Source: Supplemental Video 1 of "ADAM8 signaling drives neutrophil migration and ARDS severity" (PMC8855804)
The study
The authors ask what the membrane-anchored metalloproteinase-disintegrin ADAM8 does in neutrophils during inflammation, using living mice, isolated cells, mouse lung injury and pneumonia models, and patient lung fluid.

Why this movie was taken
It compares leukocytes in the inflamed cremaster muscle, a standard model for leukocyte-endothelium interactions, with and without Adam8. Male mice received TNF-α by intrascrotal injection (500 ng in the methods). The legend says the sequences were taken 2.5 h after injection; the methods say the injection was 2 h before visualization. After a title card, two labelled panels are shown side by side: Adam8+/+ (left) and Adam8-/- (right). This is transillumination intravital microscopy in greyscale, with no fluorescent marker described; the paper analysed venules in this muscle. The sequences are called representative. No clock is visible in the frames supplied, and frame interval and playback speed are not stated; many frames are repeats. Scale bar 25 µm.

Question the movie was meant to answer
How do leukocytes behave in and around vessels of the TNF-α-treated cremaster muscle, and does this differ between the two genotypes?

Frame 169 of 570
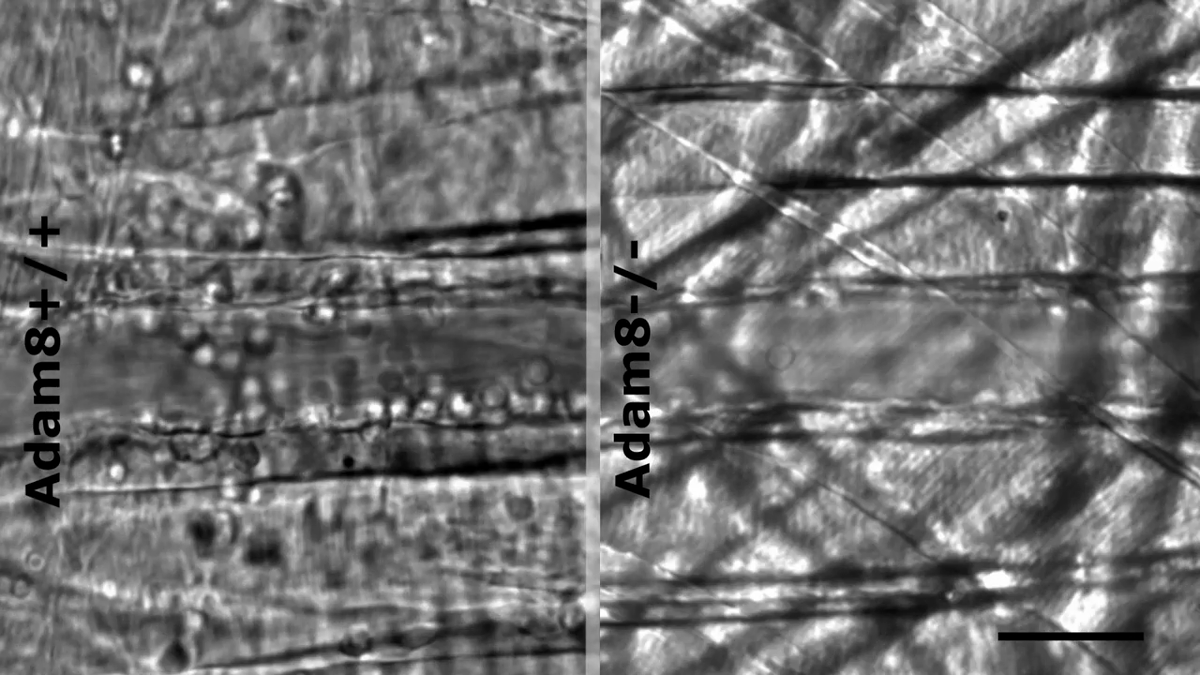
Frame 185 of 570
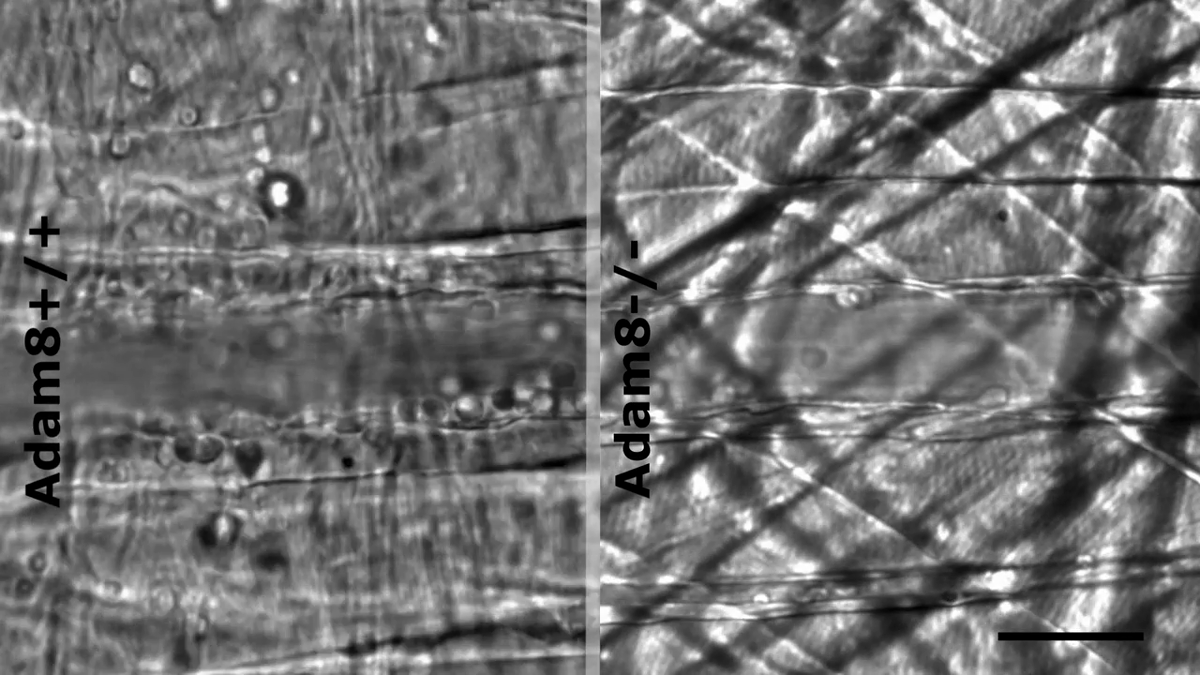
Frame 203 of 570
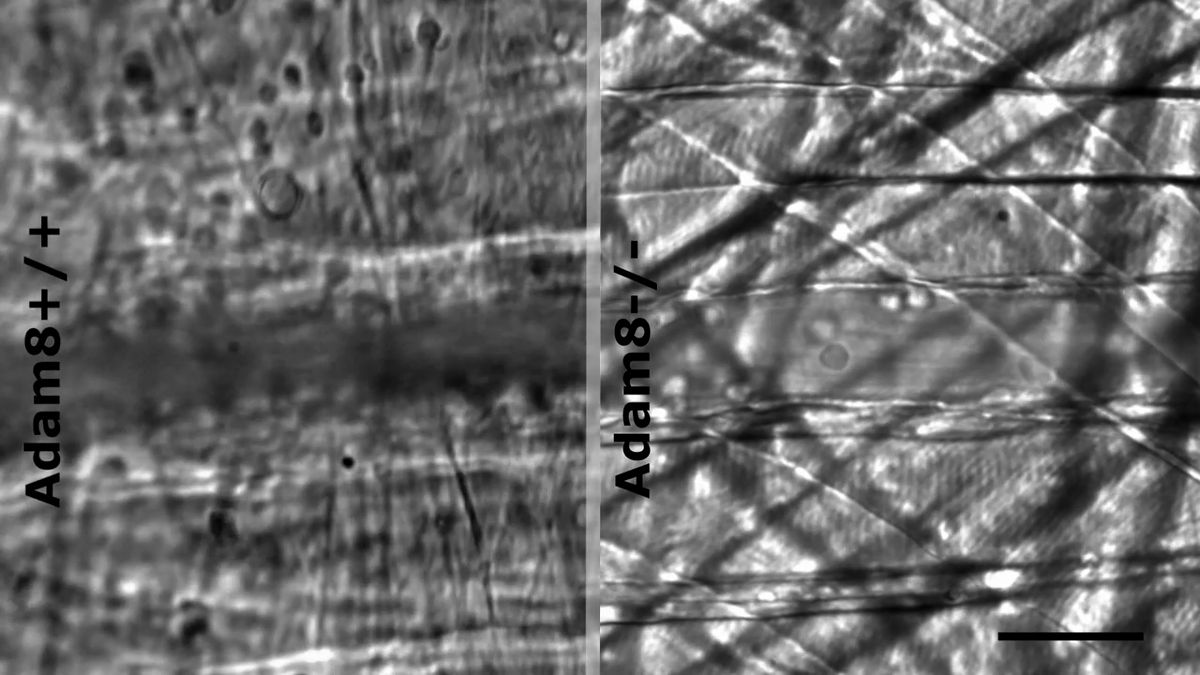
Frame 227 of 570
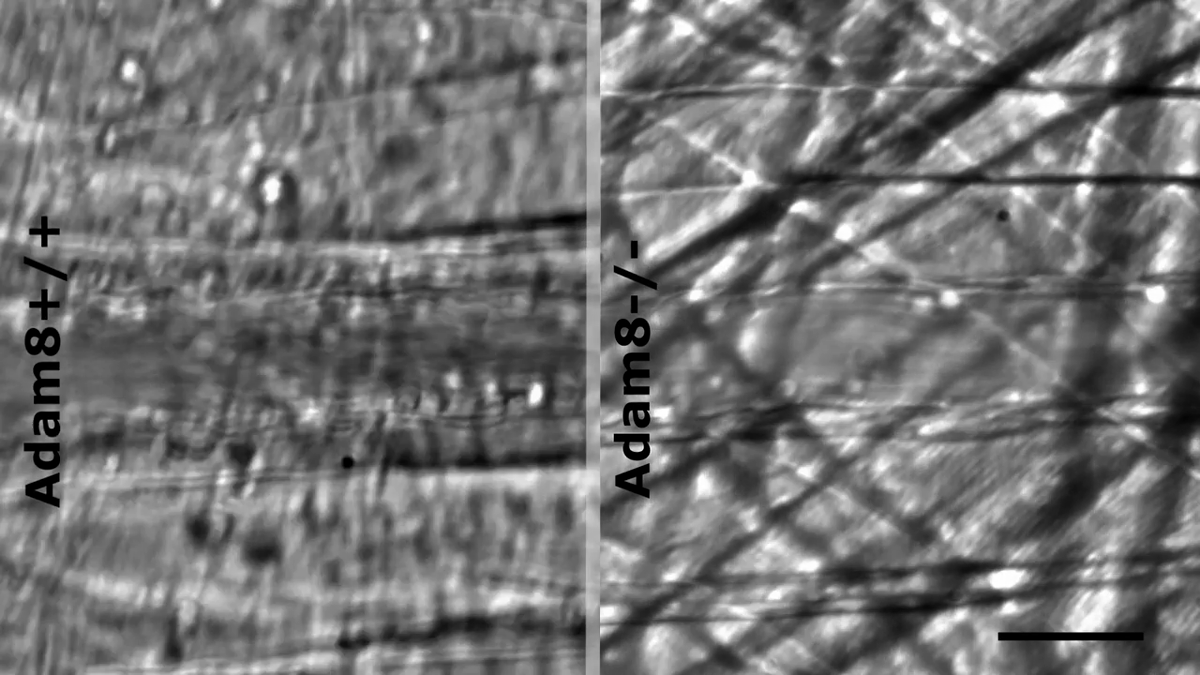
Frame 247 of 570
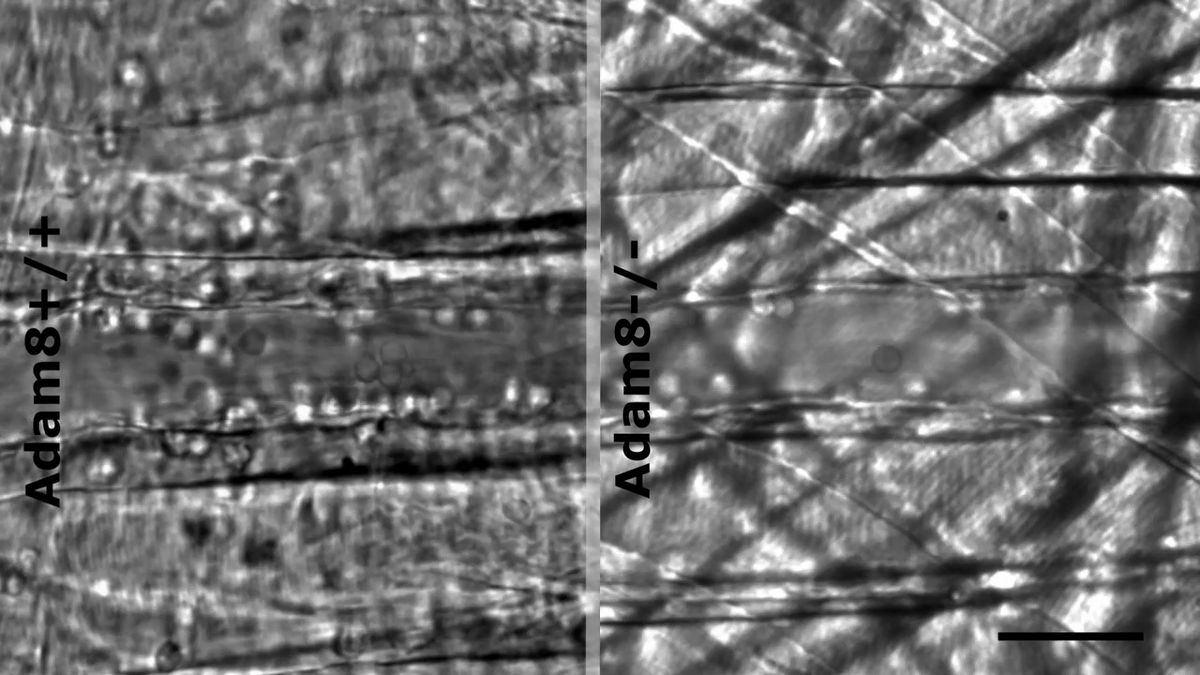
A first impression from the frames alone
The two walls of the Adam8+/+ venule behave differently: leukocytes roll along one while the other holds an arrested row. Frames: in the close-ups a round luminal cell at the wall opposite the row moves steadily downstream over about frames 487-569, apparently by more than 15 µm if it is the same cell, and another appears to move several µm over 163-185. Over the later interval a bright cell in the row shifts only about 2 µm, and a ring-like body in the muscle seems to shift by a similar amount, so part of that small creep may be tissue drift. The notes concentrate on the row and barely describe this opposite wall. Inference: arrest is a local property of the endothelium or local shear (patchy ICAM-1, chemokine, an upstream junction) and not only of the leukocyte's genotype. By eye, this wild-type rolling is not clearly slower than rolling in the Adam8-/- venule, which would place the genotype difference in arrest sites or arrest probability.

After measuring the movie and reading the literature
The "stuck" row of white cells partly moves
In the normal mouse's inflamed vessel, white blood cells roll along one wall, and the row on the opposite wall that looked stuck is a mix of slowly moving and stationary bodies, so a clean split into a rolling wall and an arrested wall is not shown.

What could not be tested comes first. The movie has no clock, one vessel per genotype and no label for endothelium or shear, so neither 30 s arrest (the paper's criterion) nor any local cause can be tested. A clean count of still cells on the upper wall also failed, because fixed wall spots look like cells.

The first reader proposed that leukocytes roll along one wall of the Adam8+/+ venule while the other holds an arrested row, making arrest local to endothelium or shear.

The rolling half is there. After removing repeated frames and registering on tissue, the named upper-wall cell moves 17.9 µm over frames 481-568, with one defocused gap. Seven of seven hand-seeded upper tracks move, median 0.62 µm per image.

The arrested half is only partly there. Nine of eleven row tracks seeded on streaks move, but that choice favours movers. Following every bright blob from seven anchor frames without a preferred direction, 28 of 46 row seeds move downstream, 16 are still and 2 go backward. In the layer touching the wall it is 17 of 33 moving and 14 still. Some objects are counted more than once. Only 3 of 35 control seeds at and below the wall line move downstream, so drift does not explain the movement. The row is therefore a mixture; whether its still bodies are arrested leukocytes is not known.

The contrast between walls is uncertain. Hand-seeded medians differ, 0.62 against 0.27, but a seed-free score gives 0.3 against 0.2, and it cannot see stationary cells.

The reader also judged wild-type rolling not clearly slower than knockout. Pooled guided tracks are slower (0.38, n=21, against 0.93, n=9), but for the upper wall alone the comparison is 0.62 against 0.93, p=0.09, and seed-free KO peaks disagree between walls. This movie does not settle it; the paper's pooled data report faster rolling and less adhesion without Adam8.

The paper pools values per vessel or group and does not compare walls in what was read. Slow rolling before adhesion in this model is known (PMC5098908), and local control by vessel geometry or ICAM-1 patches has been described. The best reading is ordinary mixed slow rolling and pausing, with a crowded file on one side. The practical point is small: such a row should not be counted as wholly adherent from stills.

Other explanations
1) First reader's contrast in a weaker form, arrested cells on the lower wall and few or none on the upper: for, 14 still seeds of 33 in the wall layer and 7 of 7 guided upper tracks moving; against, 17 of 33 wall-layer seeds move, and still spots on the upper wall cannot be told from texture; about 25%. In the strict form, a wholly arrested row, about 3%. 2) A reproducible difference in endothelial adhesiveness or shear between walls: guided medians for, seed-free 0.3 versus 0.2 against; one vessel; about 20%, overlapping the others. 3) Focal projection: cells off the focal-plane wall are counted with the row; supported by 11 of 13 off-wall seeds moving; likely contributes. 4) Tissue drift: not the main cause, controls centre on zero. 5) Different cells revealed by focus: rejected for the named upper cell apart from its gap, but possible in the row, where identities exchange when cells touch.

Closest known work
Nearest opened: PMC5098908 (passages), slow rolling then adhesion of neutrophils, with imaging in the same TNF-α cremaster model; same behaviour, walls not compared in the passages read. PMC6008471 (passages): adherent leukocytes in vivo sit preferentially after vessel expansions; local flow control, different bed. PMC10378177 (passages): macrophage-induced ICAM-1 hot spots in gut vessels; patchy endothelium, different tissue. PMC9827561 (abstract only): heterogeneous ICAM-1 sets transmigration hotspots. PMC8855804 (source, passages): same movie, pooled values. Left as new: only an opposite-wall comparison in one venule, which this movie does not establish.

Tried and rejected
My own first claims that the row mostly rolls and that WT is clearly slower than KO: narrowed after the unselected count and the p=0.09 upper-wall comparison. A bright row cell overtaking neighbours (frames 379-436): the cells touch near frame 415, so overtaking and exchange of identity cannot be separated. Automatic blob tracking: fragmented by focus change and wall texture. Dating the movie: no clock; about 10 images/s would match the reported µm/s values, but this is inference only.

